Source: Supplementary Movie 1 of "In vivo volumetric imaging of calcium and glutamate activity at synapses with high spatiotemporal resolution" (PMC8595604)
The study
The authors scan an axially elongated Bessel focus in 2D, so that each frame projects a whole volume, and develop adaptive optics (AO) to correct the distortion of that focus by the sample. They test it in mouse and zebrafish brains.

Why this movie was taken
It is part of the test on functional calcium imaging. An awake, head-fixed mouse has sparse primary visual cortex (V1) neurons expressing the calcium indicator GCaMP7s (greyscale, brighter when calcium rises). Dendrites and dendritic spines are filmed at 340-400 µm below the pia (128 × 128 × 60 µm volume, 940 nm). A cell body at 390 µm was used to measure the aberration. Left: Bessel without AO; right: same volume with AO, at equal laser power. Full-field gratings drifting in 12 directions were shown; the corner icon appears to mark the stimulus (plain white, probably blank; stripes, grating). Frames are trial averages (10 trials). Methods give 1.5 Hz and 4 s blank, 6 s grating, 2 s blank; movie playback timing is not stated. Scale bar 10 µm.

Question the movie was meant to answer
What do the structures and their fluorescence over time look like during visual stimulation, in each of the two imaging conditions?

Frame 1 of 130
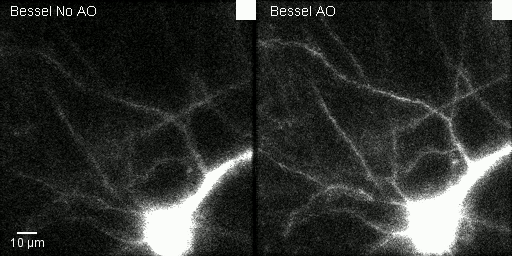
A V1 neuron sits here with its dendrites, the branches on which it receives most of its excitatory input, largely at spines. The cell body gives off a thick trunk, possibly the apical dendrite, and several thin dendrites leave the soma and trunk; others may belong to neighbours. Because 60 µm of depth is projected into one plane, crossing branches need not touch.

In cortex generally, glutamate released onto a spine admits calcium through NMDA receptors and voltage-gated channels, while back-propagating action potentials or dendritic spikes can raise calcium along whole branches. GCaMP7s reports both, with a decay slow enough to be followed at 1.5 Hz. Many V1 neurons prefer certain grating orientations, so the drifting gratings will test which spines and branches respond to which direction; averaging ten trials favours stimulus-locked responses.

The plain icon suggests a blank period, so this is probably near baseline. The thin dendrites are dim and fairly even along their length, with no branch standing out as active. The saturated soma and trunk reflect large indicator-filled volume and display scaling, so they cannot be read as firing. The same dendrites look sharper and brighter with AO because the focus is restored, not because calcium is higher; a few bright puncta beside them could be spines.

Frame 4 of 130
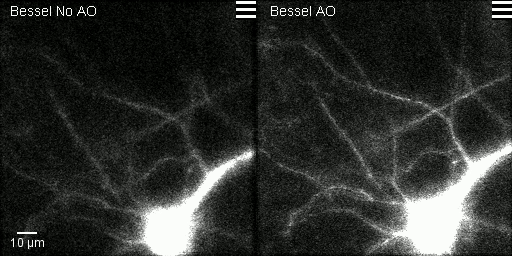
The grating has just come on, but these dendrites show no clear calcium response yet. The long thin dendrite leaving the trunk dims and recovers during the blank and is dimmer again at grating onset. The oblique dendrite that crosses it looks somewhat stronger with AO, but not in the uncorrected view. Changes this small and inconsistent could be ongoing activity left after averaging only ten trials, slight brain movement or noise, so they do not show a preference for this grating.

In mouse V1, visually driven input generally arrives within about a tenth of a second, so synaptic activity may already have begun. Calcium and GCaMP7s fluorescence take longer to build up, and this first grating frame may catch only the start. The bright punctum near the trunk was already present during the blank and flickers, so it is not evidence of a newly activated spine. The saturated soma cannot show whether the neuron is firing.

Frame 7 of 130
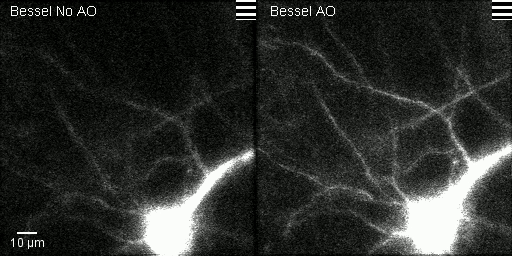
The neuron may have given a small, brief response just after grating onset. In the second grating frame the long, straight and thin dendrites brighten together in both views, to about 15-20% above the end of the blank, and the glow around the saturated soma widens too. By now this rise has mostly gone although the same grating keeps drifting. Calcium entering many branches at once and then being cleared, as after a few back-propagating spikes, could do this, but the change is within the range of the earlier blank fluctuations.

One of the frames since onset repeats the one before it, so the grating has been sampled only three times, about 2 s at 1.5 Hz. GCaMP7s generally reports strong spiking or dendritic spikes well within that time, so indicator delay is a poor reason for the absence of a larger signal.

The oblique dendrite does not share the rise: it fades slightly with AO and stays low without. The punctum near the trunk brightens only modestly alongside its neighbours, so it does not behave like a spine driven on its own.

This direction is probably a weak stimulus for the visible branches. Small or unreliable spine signals could be lost in noise, and inhibition could be limiting firing, but neither can be seen here.

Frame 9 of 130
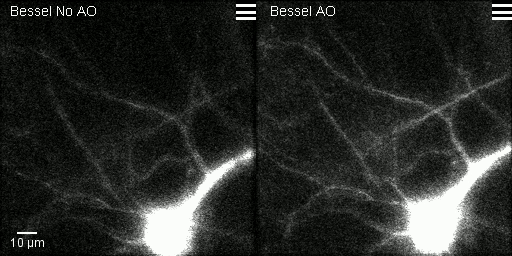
The oblique dendrite may be gaining a little calcium while the long dendrite from the trunk is not, but a response to this grating is still unproven. With AO, the oblique branch looks stronger along much of its visible length over the last two frames, while the long dendrite and the thin process rising from the soma fade. If real, so extended a rise would suggest branch-wide calcium entry, from back-propagating or dendritic spikes, rather than input to one spine. The oblique branch may also belong to a neighbouring neuron, which could explain its separate behaviour.

The view without AO does not confirm this: there the long dendrite and some thin branches near the soma recover slightly, and the oblique branch stays faint. Calcium locked to the grating should rise in both trial averages, so the opposite changes in the long dendrite more likely reflect ongoing activity, small brain movement or noise. The punctum near the trunk remains weak, with no sign of a sustained spine response.

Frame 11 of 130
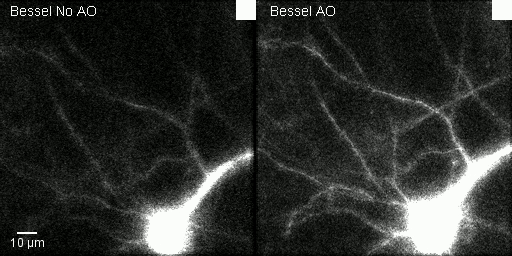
This neuron's own dendrites brighten together as the icon returns to blank, while the oblique dendrite fades. With AO, the long dendrite, the thin process climbing from the soma, the curved side branch and several basal branches gain roughly a third. Without AO the long and straight dendrites also recover from a dip, though only to about their earlier level. A rise shared by so many branches could mean calcium entry from back-propagating spikes, perhaps at stimulus offset.

The blank probably does not follow this grating in real time, however. The authors showed directions in pseudorandom order and averaged each one separately, so this frame most likely opens the average for the next direction, and the jump may simply be a join. This first direction contributes three blank frames and six distinct grating frames, which at 1.5 Hz would be only about 4 s of grating rather than the stated 6 s, so the real timing stays uncertain.

The oblique dendrite was still fairly strong in the last grating frame with AO and now dims in both views. Its opposite behaviour suggests it belongs to another neuron or depth. No spine responds convincingly.

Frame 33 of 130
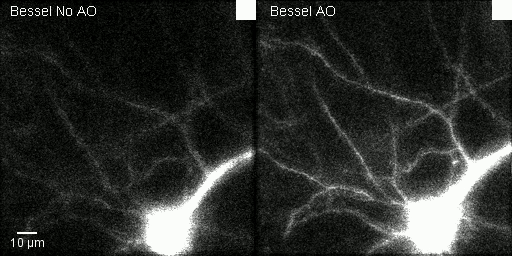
After three grating directions, the neuron shows only small, brief rises at grating onset and nothing that lasts through a grating. At the start of both the second and the third grating, the straight dendrite and curved side branch brighten in both views for a frame or two, more clearly without AO, then weaken while the grating is still drifting. A few back-propagating spikes followed by calcium clearance could produce this.

The oblique dendrite does not follow that pattern. It is bright through most of the third direction's average in both views, blank and grating alike, so my suggestion at frame 11 that it carried a grating-related signal now looks weak. It then drops at the change to the next direction, within one frame with AO and over about three frames without.

At the same step the curved side branch and basal branches become crisper with AO, while the uncorrected dendrites stay dim. Offset firing should appear in both trial averages, so a join between separately averaged directions, perhaps with a slightly different depth or activity state, fits better.

The punctum by the trunk sharpens with its neighbours, giving no evidence of isolated spine input.

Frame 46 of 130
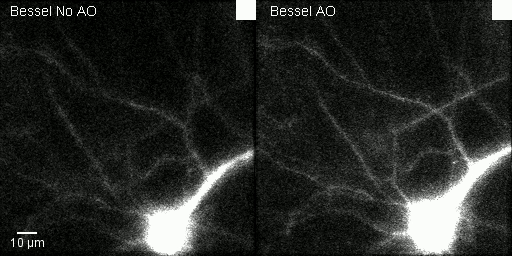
The neuron gives a clear branch-wide response to the fourth grating. As its vertical stripes appear, the long, straight, thin, curved and basal dendrites brighten together in both views, peaking in the second frame at roughly 40% above the blank with AO and nearly 60% without. The glow beside the saturated soma widens too. All return to or below the blank level by about the fourth sampled frame, while the grating is still drifting. Calcium entering many branches within a frame and then being cleared is what a short burst of back-propagating spikes would produce, so this is probably brief onset firing, cut short by adaptation or inhibition that cannot be seen here.

The oblique dendrite stays flat or dim in both views. It appears to bend into the thin process climbing from the soma, but that process rises with this neuron's other dendrites and the oblique one does not, so they probably only overlap in the projection and the oblique dendrite belongs to a neighbour.

During the following blank, the long dendrite, basal branches and trunk punctum fade with AO while the oblique dendrite strengthens; without AO, the long dendrite recovers instead. This disagreement is not stimulus-locked calcium; residual ongoing activity or a small depth shift could explain it.

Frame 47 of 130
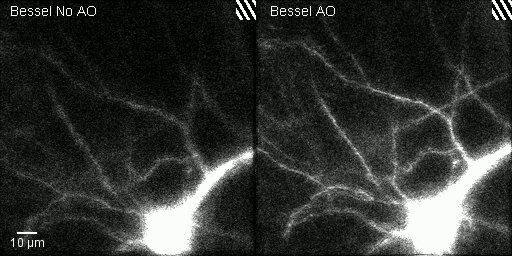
The neuron probably fires again as this new grating comes on, sending calcium into many branches at once. From the blank to the first grating frame, the straight dendrite, thin process, curved side branch and basal branches brighten in both views, to about 55-70% above the blank average. The glow around the saturated soma and trunk widens in both as well. Back-propagating action potentials could raise calcium this widely, and GCaMP7s can report a burst within one such frame.

The last blank frame was unusually dim with AO, which exaggerates the step there, and the long dendrite has so far gained only a little without AO. A focus shift alone is nevertheless a poor explanation: the two views come from separate recordings and rise together at the same moment in the stimulus. The oblique dendrite does not join in; it stays about level with AO and weakens without.

The trunk punctum brightens with its neighbours, so it gives no evidence of isolated spine input. A rise that lasts through this grating would support a sustained response to its direction.

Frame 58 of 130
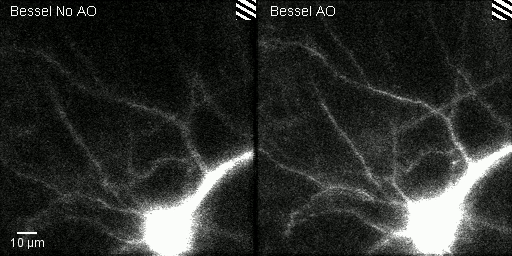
The neuron probably fires early in this grating and then falls quieter while it is still drifting. The straight dendrite, curved side branch, basal branches and long dendrite stay bright for the first few frames in both views, the long dendrite without AO catching up in the second sampled frame, and then fade together, as the glow around the saturated soma and trunk shrinks. A decline spread over several frames and many branches, in two separate recordings, fits calcium being cleared after a burst of back-propagating spikes. The rise does not last through the grating, so this would be an onset or adapting response, perhaps curtailed by inhibition or synaptic depression, neither visible here.

In the blank, the oblique dendrite strengthens with AO while its neighbours weaken, again behaving independently of them. The next grating begins with a smaller rise, clear without AO and barely present with it, weakly hinting that the earlier direction drives this neuron better. The trunk punctum follows its neighbours, so no isolated spine input is evident.

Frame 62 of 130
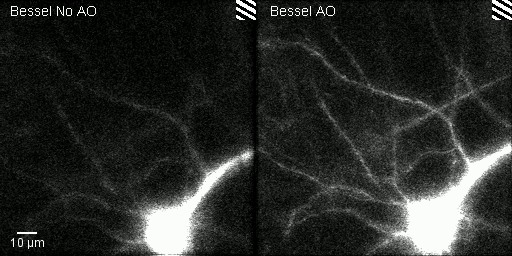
The neuron gives at most a weak onset response to this direction. Without AO, the dendrites were brighter for the first two sampled frames of the grating and now fade step by step, and the glow around the soma and trunk shrinks. With AO, the rise is only just detectable: the long dendrite, straight dendrite and basal branches hold nearly steady before dimming slightly, while the soma glow contracts a little. Calcium falling after a little spiking could explain the fade without AO, but the poor match between views means ongoing activity, arousal or a slow focus change in one set of trials could contribute.

This direction therefore seems to drive the neuron less than the previous one, which modestly strengthens the hint of direction preference. It also shows that a gradual fade shared by many branches, seen in one view only, is not by itself evidence of calcium clearance.

The oblique dendrite becomes a little clearer with AO, out of step with the rest. The trunk punctum flickers without lasting gain, so no spine response stands out.

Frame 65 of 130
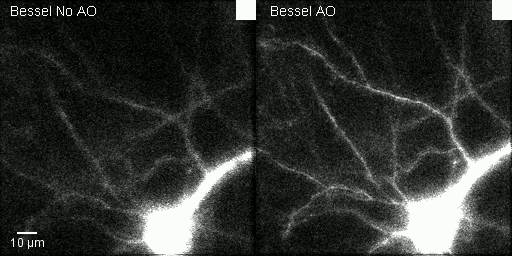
The neuron gets through the rest of this grating without a sustained calcium rise. Without AO its dendrites recover for one frame and dim again; with AO they brighten a little in the last grating frame and more at the change to blank, where the long dendrite, straight dendrite and curved side branch strengthen in both views.

Firing as a grating disappears could do this by sending back-propagating spikes into many branches. But each direction was averaged separately and shown in pseudorandom order, whereas the movie arranges them by angle, so this blank most likely opens the next direction's average rather than following this grating. The jump is then a join between different sets of trials. The oblique dendrite supports this: it fades with AO while emerging strongly without it, which one stimulus-locked calcium signal should not do. Different depth or activity in the two recordings explains that better.

The trunk punctum stays visible with AO but shows no independent spine response.

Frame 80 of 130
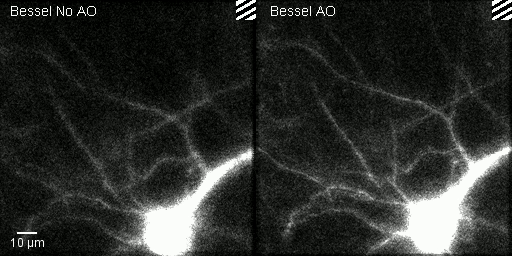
The neuron probably gives another small onset response to the grating that has come and gone, and may be starting one to the new grating. When the earlier stripes appeared, horizontal again but probably drifting the opposite way to the first grating, the straight dendrite, thin process and soma glow rose for about two sampled frames in both views, then declined while it was still drifting. Nothing lasted through it.

The oblique dendrite behaves quite differently. Without AO it is bright through this direction's blank and grating and remains fairly strong now, while with AO it is dim. A signal that ignores the stimulus and differs between recordings does not report a visual response; it may lie near the edge of the projected volume, or its own neuron may differ in activity.

At the change to blank, the long dendrite fades with AO but recovers without it. A true offset response should brighten it in both trial averages, so a join between averages fits better.

In the first frame of the new grating, the curved side branch and basal branches strengthen in both views, but the long dendrite does not gain with AO, so one frame is not yet decisive. The trunk punctum flickers without lasting gain, so isolated spine input remains unsupported.

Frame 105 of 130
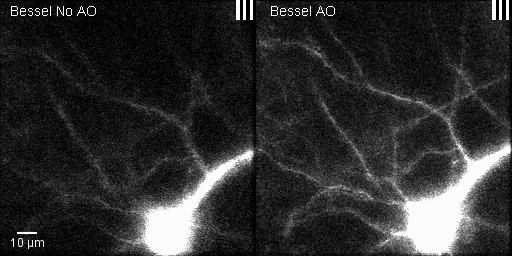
The neuron has fired briefly, it seems, at the onset of each grating in this stretch, and most strongly at the latest one. The response that began at frame 80 extends to the long dendrite one frame later in both views. The next grating brings a rise of roughly a third with AO and half without over its first two frames. When the vertical stripes return, the long, straight, thin, curved and basal dendrites all brighten in both views, with AO reaching one of the highest levels so far at frame 103. Each time the branches sink back within a few frames while the grating continues, as a short burst of back-propagating spikes followed by calcium clearance could produce.

Since several directions do this, much of the response is not selective and may reflect contrast onset or arousal. But this strong rise shares its orientation with the large one near frame 38, so a mild preference for near-vertical stripes is possible.

Between directions the views still disagree: without AO most dendrites are faint late in the previous grating and recover in the next blank. Since frame 80 the oblique dendrite has faded without AO but become clearer with it, without rising at onsets. The trunk punctum follows its neighbours, with no sign of independent spine input.

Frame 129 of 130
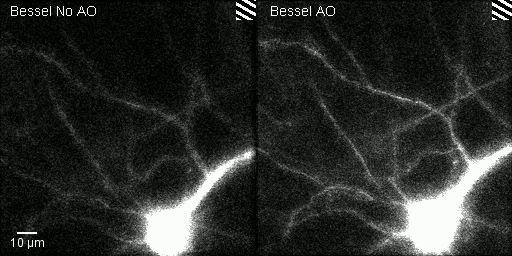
The neuron ends the movie without a response that lasts through a grating, but with two more brief onset bursts. In the previous grating its dendrites rose by about 40% in both views over the first two frames, from a low blank level, then faded. In the first frame of the last grating the long dendrite, straight dendrite and curved side branch strengthen in both views and then weaken over a few frames, as back-propagating spikes followed by calcium clearance could produce.

The oblique dendrite fades in both views at that last onset and recovers soon after. It has shown no consistent rise with this neuron's branches at grating onsets, even though the thin process it meets does rise, so it probably belongs to a neighbour. Its absence from the onset bursts is therefore not evidence against spiking. Movement is also a weaker explanation than it was: the bursts recur in two separate recordings, and the branches brighten without becoming narrower, as a better focus would make them.

Late in the previous grating both views dim, with AO recovering only in its final frame. The trunk punctum stands out at onset only as its neighbours brighten, so it does not show isolated spine input.

The onset response is now well supported. Orientation preference is only suggested, and weak spine responses would need measured traces corrected for shared dendritic calcium.

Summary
A V1 neuron gathers excitatory input on dendritic spines. In other work, glutamate raises calcium in single spines, while back-propagating spikes raise it across branches; GCaMP7s reports both. Twelve directions pass here in 30° steps, each a separate average of three blank and six distinct grating frames (some frames are repeats), so changes where a grating gives way to a blank are mostly joins, not offset responses.

The neuron answers most gratings with a brief, branch-wide rise. Averaged over directions, its dendrites are about 25% (AO) to 30% (no AO) brighter in the first two grating frames than late in the blank, and are back at that level by the fourth. The rise appears in 11 of 12 directions with AO and all 12 without, in separate recordings. It is largest near frames 37-39, 47-50 and 101-103. The trunk punctum and soma-edge glow follow it, and the straight dendrite's width does not change, so brief firing is more likely than a focus shift. Nothing lasts through a grating.

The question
The movie answers well for structure: with AO, dendrites are narrower (the straight one about 2.0 rather than 2.8 µm) and mostly about twice as bright, distant processes emerge, and small puncta that may be spines stand out. This holds in blanks and gratings alike, so it reflects the restored focus, not more calcium.

Fluorescence over time is answered in part. Both conditions show the same onset response in shared dendritic calcium; slower fluctuations disagree between them. No spine response separate from its dendrite could be established here, and the saturated soma hides its own activity.

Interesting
1. Brief onset response. The neuron's branches change together (most pairs correlate at 0.7-0.9 with AO), as in other V1 neurons, where sibling tuft branches correlate at about 0.9 [PMC6974354]. The single-plane companion recording of what looks like the same neuron also brightens after grating onset, more clearly with AO. Confidence is high that the rise is real, moderate that it is spiking. Adaptation, inhibition or arousal could end it; unsaturated soma recordings with pupil and running measurements would separate these.

2. Possible orientation preference. The strongest peaks come at vertical stripes moving in both directions (near frames 38 and 103) and at the neighbouring orientation (near 49). The twelve peak levels agree between the two views (correlation 0.8), and both favour near-vertical stripes, but the bias is weak, the rises measured from each blank agree less well, and the uncorrected single-plane recording does not repeat it. Confidence is low to moderate; single-trial tuning curves would test it. Strong selectivity is not seen.

3. The oblique dendrite. It shows no correlation with this neuron's branches in either view and no average onset response, and its two views do not agree. It probably belongs to a neighbour (moderate confidence). It is narrower when brighter, and it often changes at joins, so depth shifts near the edge of the projected volume may add to real activity. A z-stack tracing its origin and simultaneous recordings at several depths would separate these.

